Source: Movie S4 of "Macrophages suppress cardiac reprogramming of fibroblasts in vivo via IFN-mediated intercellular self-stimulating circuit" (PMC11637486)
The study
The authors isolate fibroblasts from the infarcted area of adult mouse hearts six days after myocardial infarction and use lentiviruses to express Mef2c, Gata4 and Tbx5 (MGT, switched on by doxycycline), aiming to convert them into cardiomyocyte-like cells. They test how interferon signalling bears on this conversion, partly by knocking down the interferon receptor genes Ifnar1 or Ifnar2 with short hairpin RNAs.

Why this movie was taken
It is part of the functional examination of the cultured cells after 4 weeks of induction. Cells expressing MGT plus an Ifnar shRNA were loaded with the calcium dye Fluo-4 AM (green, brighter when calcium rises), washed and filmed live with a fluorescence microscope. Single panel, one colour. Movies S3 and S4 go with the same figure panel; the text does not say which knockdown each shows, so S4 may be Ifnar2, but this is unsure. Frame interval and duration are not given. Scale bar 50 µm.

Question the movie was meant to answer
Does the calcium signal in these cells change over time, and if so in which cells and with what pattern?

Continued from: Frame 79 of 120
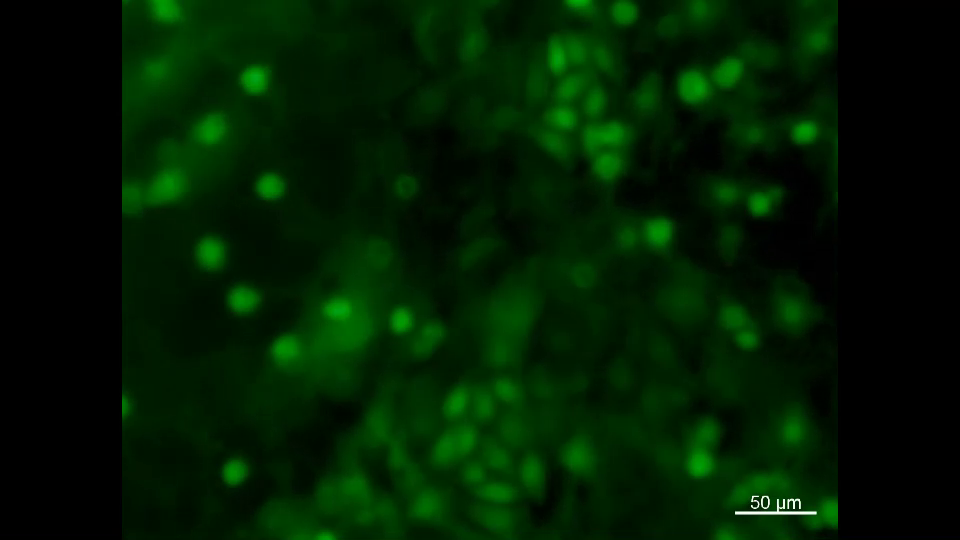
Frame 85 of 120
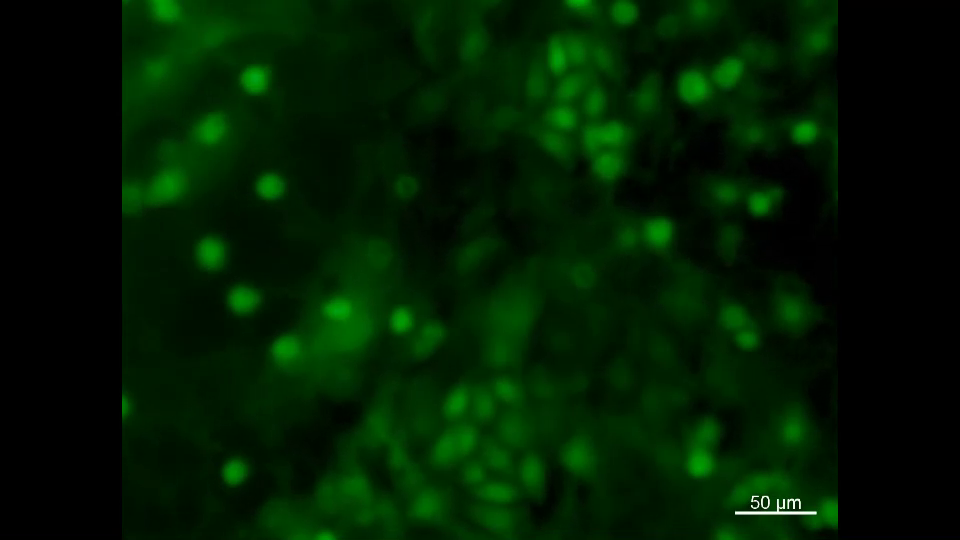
Several cells raise their calcium together in the image at frame 85. The strongest is a spread cell at the corner of the field, beside the region that rose at frame 55; its Fluo-4 signal goes up by about half along its length. The edge cell of the upper cluster fires again, more weakly than at frame 31, and the faint elongated cell between the clusters rises for the third time. A dim body in the lower cluster gains about a tenth. Meanwhile the broad faint cell returns to its low level, ending its third transient.

The edge cell's second rise shows that its first was not a one-off. Store release or channel entry, then pumping, can account for each event.

Four cells far apart rising in one image recalls frame 31, but a few coincidences are expected when about a dozen cells fire at random, and the cells between them stay quiet. A conducted beat should have included those. Repeated but irregular firing by separate cells fits best.

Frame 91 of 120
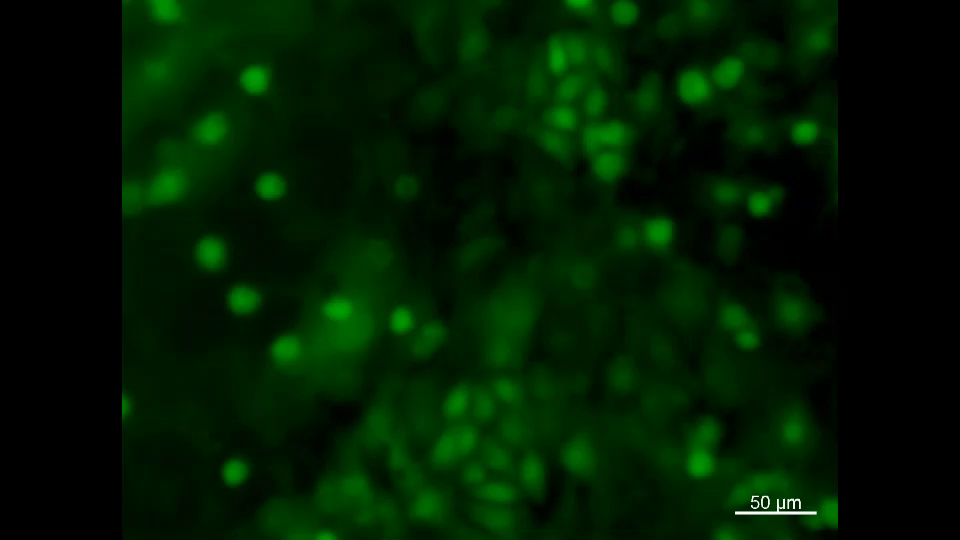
A faint cell between the lower oval cluster and the bright pair off to its side raises its calcium at frame 91, when its Fluo-4 signal jumps by about 40%. Brighter cells nearby do not move or brighten, so a lamp or focus change is unlikely. A rise within one sampling step fits store release or channel entry outpacing the pumps.

In the same step three cells end the transients of the previous image: the spread cell at the corner of the field, the edge cell of the upper cluster and the elongated cell between the clusters all return close to their earlier levels. Each therefore cleared its calcium promptly, as a cell with working pumps and exchangers should.

The rimmed bodies soften slightly in this image, as they did at frame 61, which is more likely bleaching or a recording step than calcium. No neighbour joins the newly active cell, so firing remains local.

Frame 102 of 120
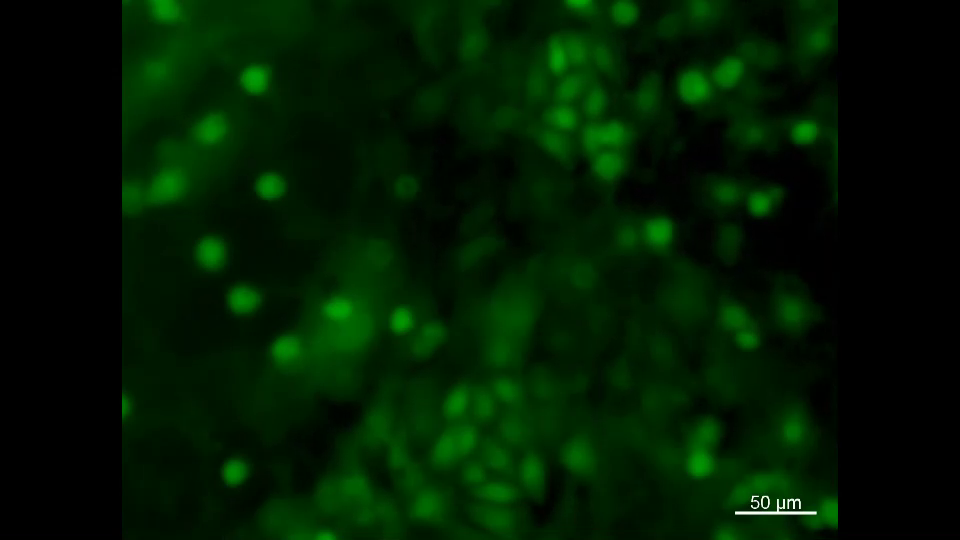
The faint cell between the lower oval cluster and the bright pair completes a brief calcium transient. Its Fluo-4 signal is back at its starting level in the next recorded image, at frame 97, and stays there. The bright pair and other nearby cells hold without moving, so this return supports a real calcium rise.

The cell probably released stored calcium or opened membrane channels briefly, then cleared the ion through SERCA and membrane extrusion. Its recovery argues against a leaky, dying cell. Rise and fall each fall between neighbouring images, so it cannot be said whether the rise was faster than the decay, as in a cardiomyocyte; fibroblasts can also produce a brief spike.

No neighbour joins in and no other cell starts a transient. The culture so far looks like irregular, independent firing by about a dozen scattered cells among mostly quiet ones, with a few of them repeating, rather than rhythmic or conducted beating.

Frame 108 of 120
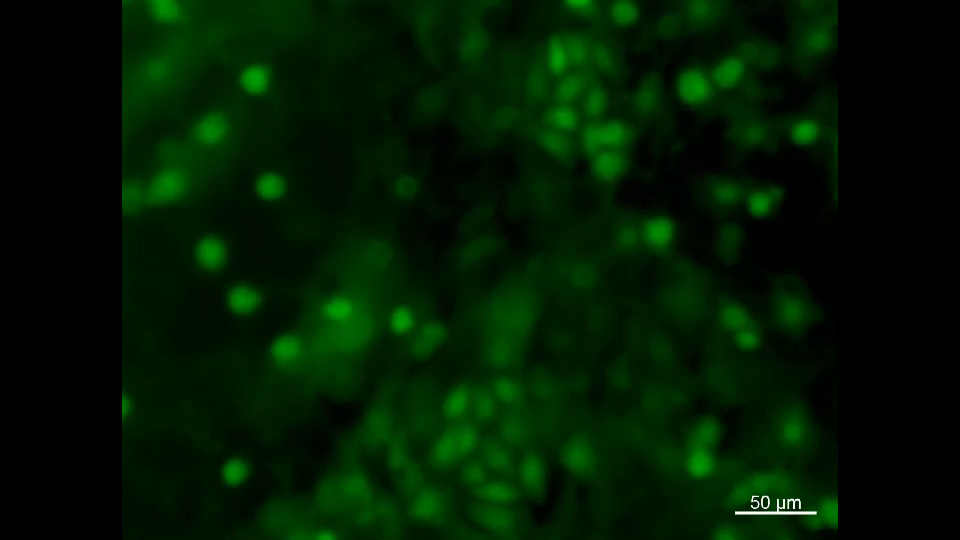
The cells return to steady calcium in this step, and none fires a transient. The upper oval cluster and its compact lower cells, the bright cell with its dim partner and the small upright oval, now back at its starting level, change only with the slow fading of the field. The cell between the lower cluster and the bright pair stays low, so its release did not start a train of spikes that this sampling would catch.

The three cells that have repeated, the upper-cluster edge cell, the elongated cell and the broad faint cell, are also at rest. Their earlier rises came at unequal gaps, unlike the regular firing of a pacemaking cardiomyocyte. In cultured human cardiac fibroblasts calcium oscillations depend on IP3 receptors and are not changed by the L-type channel blocker nifedipine [PMC6956282], whereas nifedipine slowed the transients of beating reprogrammed mouse cells in another study [PMC4579788]. That test, not this trace, would say which kind of release these cells use.

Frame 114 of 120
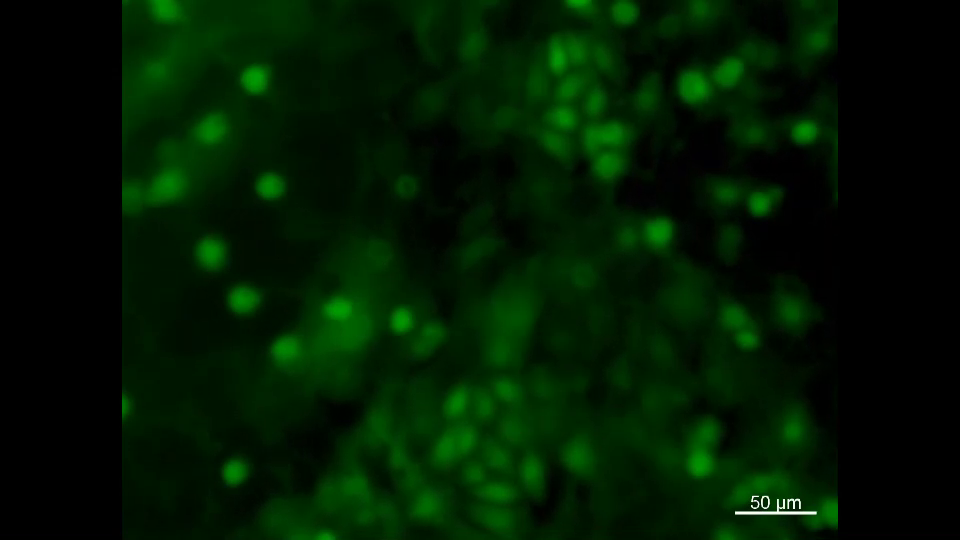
The cells hold their cytosolic calcium steady for another step, and none fires a transient. Both oval clusters, the broad spread cells, the bright cell with its dim partner and the small upright oval show nothing beyond slow fading, and none of the cells that fired earlier is active. This is the third recorded image in a row without a new rise, after a long stretch in which almost every image had one. Chance, emptied stores or harm from the illumination could each explain the lull.

The bright round cells deserve one caution. They only fade, but Fluo-4 responds little once calcium is well above its affinity, so a stressed cell with chronically high calcium could hide further rises. The faint cells have more room to brighten, and their stillness is better evidence of rest.

This movie alone cannot say whether lowering the interferon receptor changed how often cells fire; that needs matched MGT cells with a control shRNA.

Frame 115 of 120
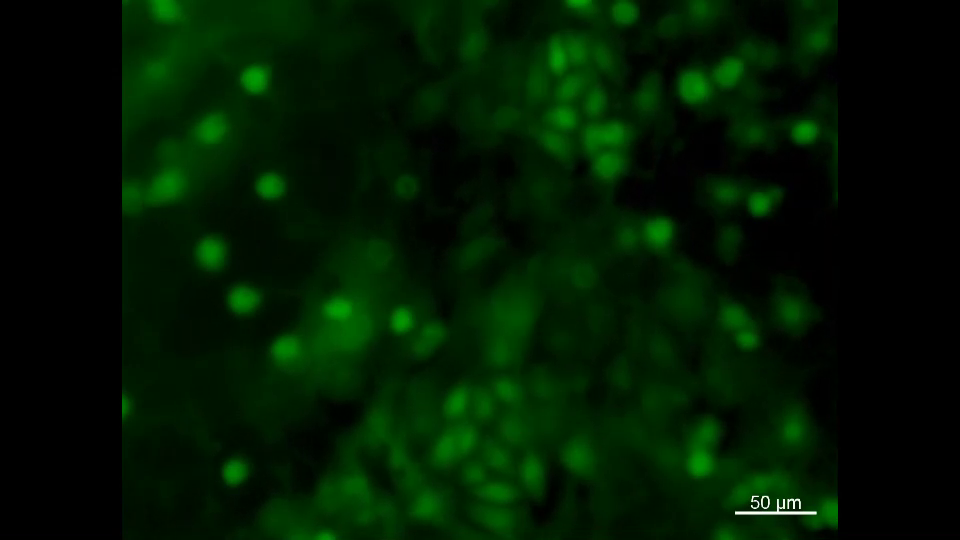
The cells hold their cytosolic calcium steady across this step, and none starts a clear transient. Frame 115 brings a new recorded image, so the comparison counts as a full sample. Fluo-4 stays level in the compact cells at the lower end of the upper cluster, in the bright cell with its dim partner, and in the broad spread cell above the lower cluster. The faint elongated cell between the clusters edges up by less than a tenth, less than in its three earlier rises and too little to call release.

The earlier transients rose between neighbouring images, so another of that strength would have been visible if it was under way at this sample. Resting leak and pumping probably remain balanced in most cells, and the reading of irregular, independent firing by scattered cells stands.

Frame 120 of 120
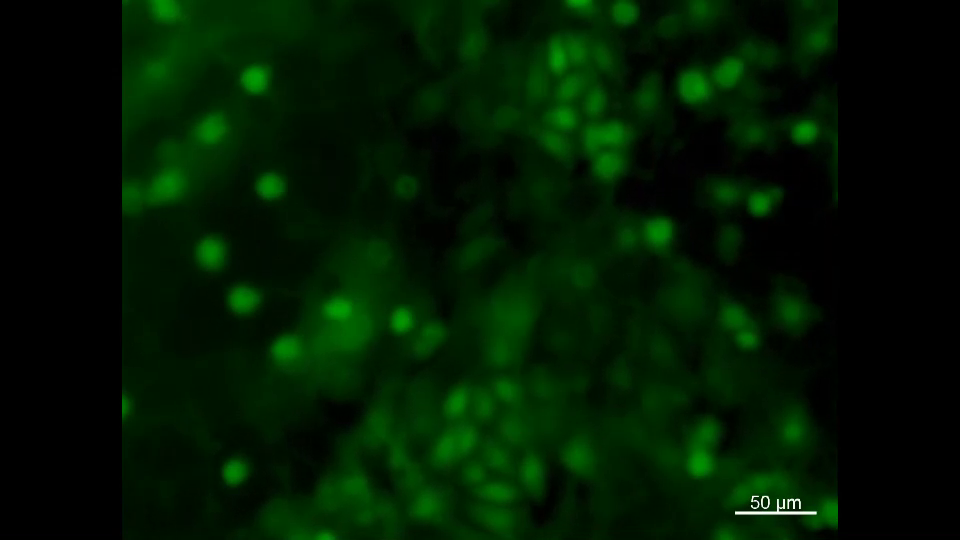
The cells end the movie with no transient in view, and these last frames add no new sample because they hold the image that began at frame 115. The activity ended with the spike of the faint cell near the lower cluster, which was over by frame 97.

Over the whole movie, about a dozen scattered cells raised their calcium. Most rose in one recorded image and recovered by the next. The small upright oval rose at frame 43 and took about six images to come back. The broad faint cell and the elongated cell each fired three times and the upper-cluster edge cell twice, at unequal gaps. One lower oval dimmed early and regained only part of its signal. Occasional store release or channel opening against otherwise balanced leak and pumping probably explains this pattern.

These cells can raise and clear calcium repeatedly, but neither steady rhythm nor spread to neighbours is shown. Calling them cardiomyocyte-like would need cardiac markers, responses to pacing, caffeine or nifedipine, and a control-shRNA comparison.

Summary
These infarct-derived fibroblasts, after four weeks of MGT with an interferon receptor subunit knocked down, were read with Fluo-4. Calcium rises when channels open or stores release it, and falls as SERCA, membrane pumps and the sodium-calcium exchanger clear it. The recording holds each image for six frames, so the 120 frames contain only 20 samples, and brief events are seen in a single sample.

Most cells stayed quiet, but about a dozen scattered cells raised their calcium. A broad faint cell rose at frames 25, 37 and 79, a faint elongated cell between the clusters at 31, 67 and 85, and an oval at the outer edge of the upper cluster at 31 (by about half) and more weakly at 85. An oval at the edge of the lower cluster rose at 31, a faint cell beside the upper cluster at 61, a spread cell at the corner of the field at 85 (by about half), and a faint cell near the lower cluster at 91. Each of these recovered by the next image. A small upright oval rose at 43 and returned slowly, by about 79. One lower oval dimmed at 13 and regained part of its signal at 31. No clear transient began after frame 91.

The bright round cells lost about a quarter of their signal over the movie, as did much of the field, which fits bleaching or dye loss.

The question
Yes, in a minority of cells. Calcium rises and falls in about a dozen separate cells, mostly dim ovals and spread cells, and at least three of them repeat. The gaps between repeats are unequal (two and seven samples in the broad cell, six and three in the elongated cell), so no steady rhythm is shown. Sampling is too coarse for the shape of a beat, and without the real frame interval no rate can be given. Touching cells mostly did not follow one another. Four cells rose together at frames 31 and 85, but random timing produces such a coincidence about one time in four. Cultured cardiac fibroblasts also oscillate, through IP3 receptors [PMC6956282], so the transients do not prove conversion. Without a control-shRNA recording the knockdown's effect cannot be judged.

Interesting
First, clearance differs between cells. Most active cells recovered within one sample, while the small upright oval stayed high for three and then declined over several. Prolonged entry or weaker pumping could cause this. Confidence is high that the decay is slow and low for the cause. Faster imaging, with caffeine and with SERCA or exchanger block, would test it.

Second, a few dim cells drifted upward, the upper-cluster edge cell and the edge oval of the lower cluster by about a quarter, while most of the field faded. Slow calcium entry or unfinished recovery could raise resting levels; continuing dye conversion could look the same. Confidence is moderate for the drift and low for calcium. A ratiometric dye, with and without external calcium, would separate these.

Third, firing stopped after a busy stretch: rises began in most images from frame 25 to 91 and none was clear in the last four. Chance, emptied stores or harm from light could explain it. Confidence is low. A longer recording at lower illumination, with electrical pacing and nifedipine (which slows transients in beating reprogrammed cells [PMC4579788]), would show whether the cells can still fire and by which route.

